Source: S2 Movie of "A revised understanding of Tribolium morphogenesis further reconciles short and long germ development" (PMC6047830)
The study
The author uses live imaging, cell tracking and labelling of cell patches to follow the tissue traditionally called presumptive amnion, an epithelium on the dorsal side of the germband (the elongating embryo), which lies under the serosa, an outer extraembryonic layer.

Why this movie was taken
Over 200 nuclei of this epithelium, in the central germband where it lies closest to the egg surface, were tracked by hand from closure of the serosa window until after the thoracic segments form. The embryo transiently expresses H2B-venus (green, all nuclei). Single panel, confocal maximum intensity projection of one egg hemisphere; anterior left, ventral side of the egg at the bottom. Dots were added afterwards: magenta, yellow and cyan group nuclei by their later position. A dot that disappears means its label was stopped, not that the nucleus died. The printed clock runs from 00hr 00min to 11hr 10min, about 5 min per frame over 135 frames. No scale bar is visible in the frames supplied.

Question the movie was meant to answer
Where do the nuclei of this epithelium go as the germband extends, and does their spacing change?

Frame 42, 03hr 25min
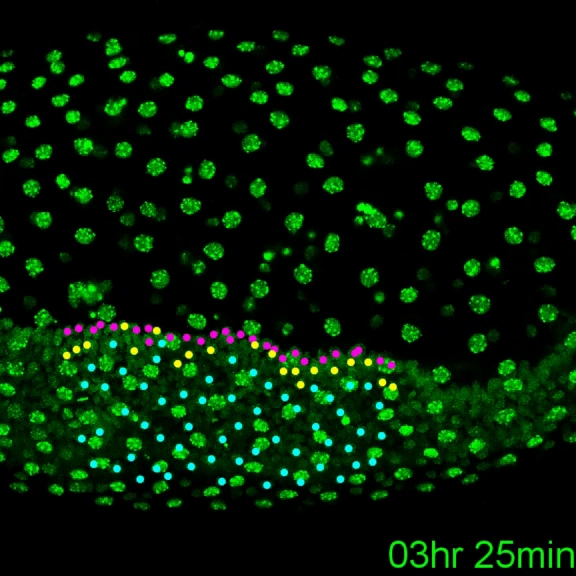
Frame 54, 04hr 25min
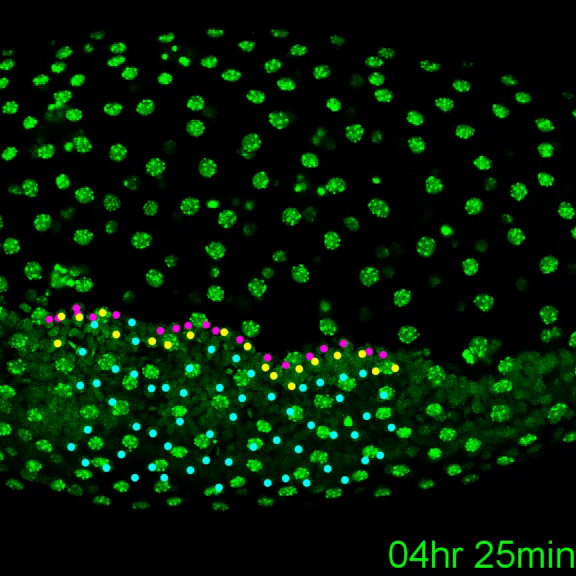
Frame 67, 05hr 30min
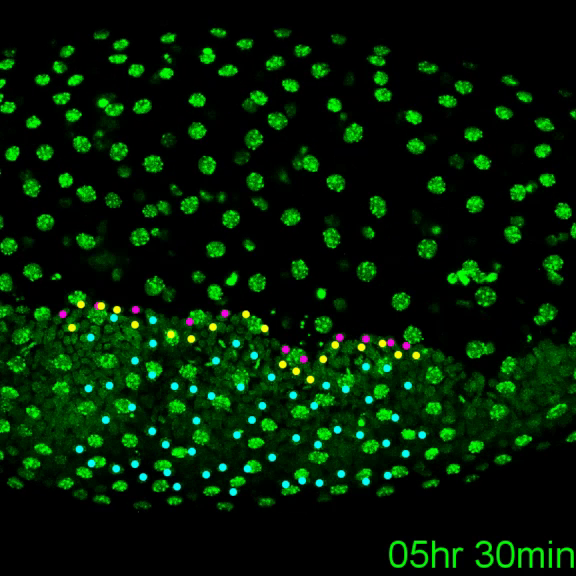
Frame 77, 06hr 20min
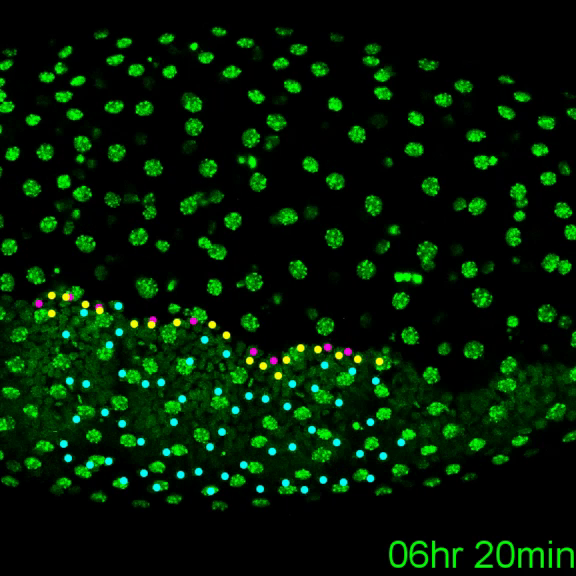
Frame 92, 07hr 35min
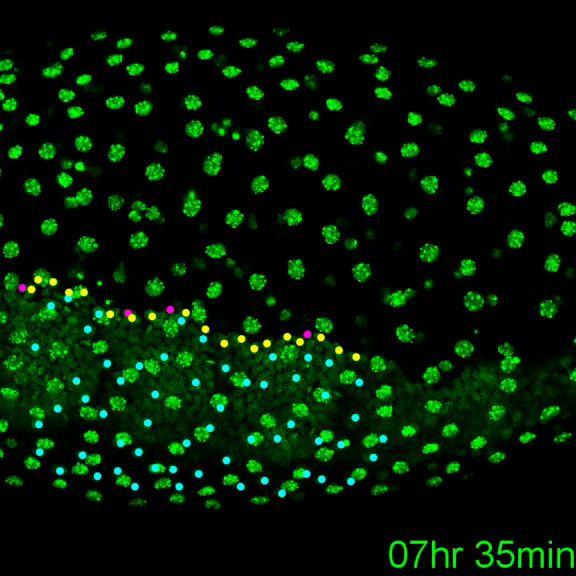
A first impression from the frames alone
A tracked rim nucleus stands off the tissue edge, then small bright chromatin specks occupy that spot: possible extrusion or death rather than turning. Frames: around 05:05 (frame 62) one magenta label lies clearly outside the rim, with tiny bright specks nearby. By 05:25-05:30 that label is no longer evident and several specks lie in about the same place, just outside the indentation; a few are still near it at 06:00-06:20. The notes treat label loss as turning under, but this one looks different. Inference: at least one marginal cell may be extruded and fragment, so loss at the margin could have two causes. The specks could instead be yolk-associated chromatin passing under the serosa, or the label could have been misplaced.

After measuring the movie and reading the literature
Beetle embryo edge cells detach and break up
In one beetle embryo, a tracked cell at the rim that was scored as joining the embryo came off the edge and its nucleus broke into bright beads within about 25-30 minutes, one of four such events found by eye along the rim; the paper already notes in one sentence that some embryo cells die in this recording.

Three tests that would settle this could not be run: the raw z-stack, a death marker, and a close look at an independent embryo. What follows rests on nuclear shape in projections of one embryo.

At the edge of the elongating Tribolium germband, cells of the dorsal epithelium flow round the rim to the ventral side. Magenta marks nuclei scored as joining it. The first reader suspected that one of them instead left the tissue and broke up. It did: 1 label of about 114 in frame 1, the ends of the others not having been inspected.

S1 is the same recording without dots (r = 0.989). In frame 58 the labelled nucleus sits at the rim, touching a second body. By frame 60 both stand off the edge. In frame 61 one is already clumpy. By frame 64 each is a cluster of about three round beads, the label still on one; in frame 65 the label is gone and the beads scatter in place. This took 25-30 minutes. Which body carried the label in frames 62-64 is uncertain, but both fragment.

The peak rose from 139 to 217 while the germband stayed flat. Summed signal was only loosely kept, between 22,000 and 37,500, so I do not claim strict conservation. The argument against yolk chromatin is that the beads form out of these bodies and nothing bright arrives. Nearby divisions show single bars.

I found four such rim events by eye, in frames 57-67, 57-65, 72-76 and 83-90, two bodies being visible in three. They were selected for beading and are a minimum. After frame 6, only this label fell below 0.25 in surrounding tissue coverage, although a weaker run at 0.31-0.34 occurs in frames 53-55, without beading. S4, S5 and S7 were only skimmed and say nothing either way.

The best reading is extrusion and apoptosis (about 90%). Caspase dependence, direction and cause, including light or injection damage, are untested.

The paper already says that several germband nuclei underwent apoptosis, citing S3, the same timelapse, and earlier fixed work that I could not identify. Fig 2, the figure of this experiment, skips the time, and the supplementary texts have no match. The nearest other paper I opened concerns late amnion and serosa apoptosis. What is left is a detail: one label classed as joining the embryo belongs to a dying cell. It does not disturb the paper's conclusion on cell flow. Whether deaths favour the rim is untested, because the speck count was not specific.

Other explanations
1. Failed or abnormal mitosis, about 4%. For: divisions nearby, and two bodies in 3 of 4 events. Against: normal plates are single bright bars. Death after a division is not excluded.
2. Other, non-apoptotic death, about 3%: cannot be told apart without a marker.
3. Yolk chromatin passing under the serosa, about 2%. For: yolk nuclei and specks drift there, and the summed signal rises between frames 58 and 62. Against: the beads form out of the two bodies frame by frame and no bright source arrives.
4. Nucleus turns under the margin intact, about 1%: the bare frames contradict it.
Separate questions, not exclusive: the label may have sat on either of the two bodies in frames 62-64, but both break up. Light or injection damage as the cause of death is open, perhaps 25% (judgement, not measured).

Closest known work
PMC6047830 (source; opened) is the nearest: same recording, states apoptosis of several germband nuclei. Left as new: only the place (rim), the frames, and that one magenta label belongs to a dying nucleus. Its reference 40 on fixed embryos could not be identified from the retrieved text, so even the place may already be known.
PMC4786423 (opened, passages): final apoptosis of amnion and serosa in late development, and apoptosis of the Oncopeltus amnion before rupture. Related tissue, much later stage.
PMC5633189 (opened, passages): low number of propidium iodide-positive (necrotic) cells in treated and control Tribolium germbands; no rim pattern, and that dye does not test early apoptosis.
PMC6794076 (opened): no match for apoptosis, death or extrusion.
PMC3828757, PMC7645651, PMC12705995, PMC13569860: titles and openings only.

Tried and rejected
Automated count of small bright puncta inside and outside the tissue: contaminated by yolk nuclei and a persistent bright cluster, so no rate or rim enrichment is claimed. Automatic backtracking: lost at frame 25, so the earlier history of this label rests on the author's hand tracking. Strict conservation of summed signal: not supported, the range is 1.7-fold. My earlier wording that no other track stood off the tissue: narrowed, because a weaker three-frame run exists in frames 53-55. Segmental spacing of the four sites: considered, not claimed.

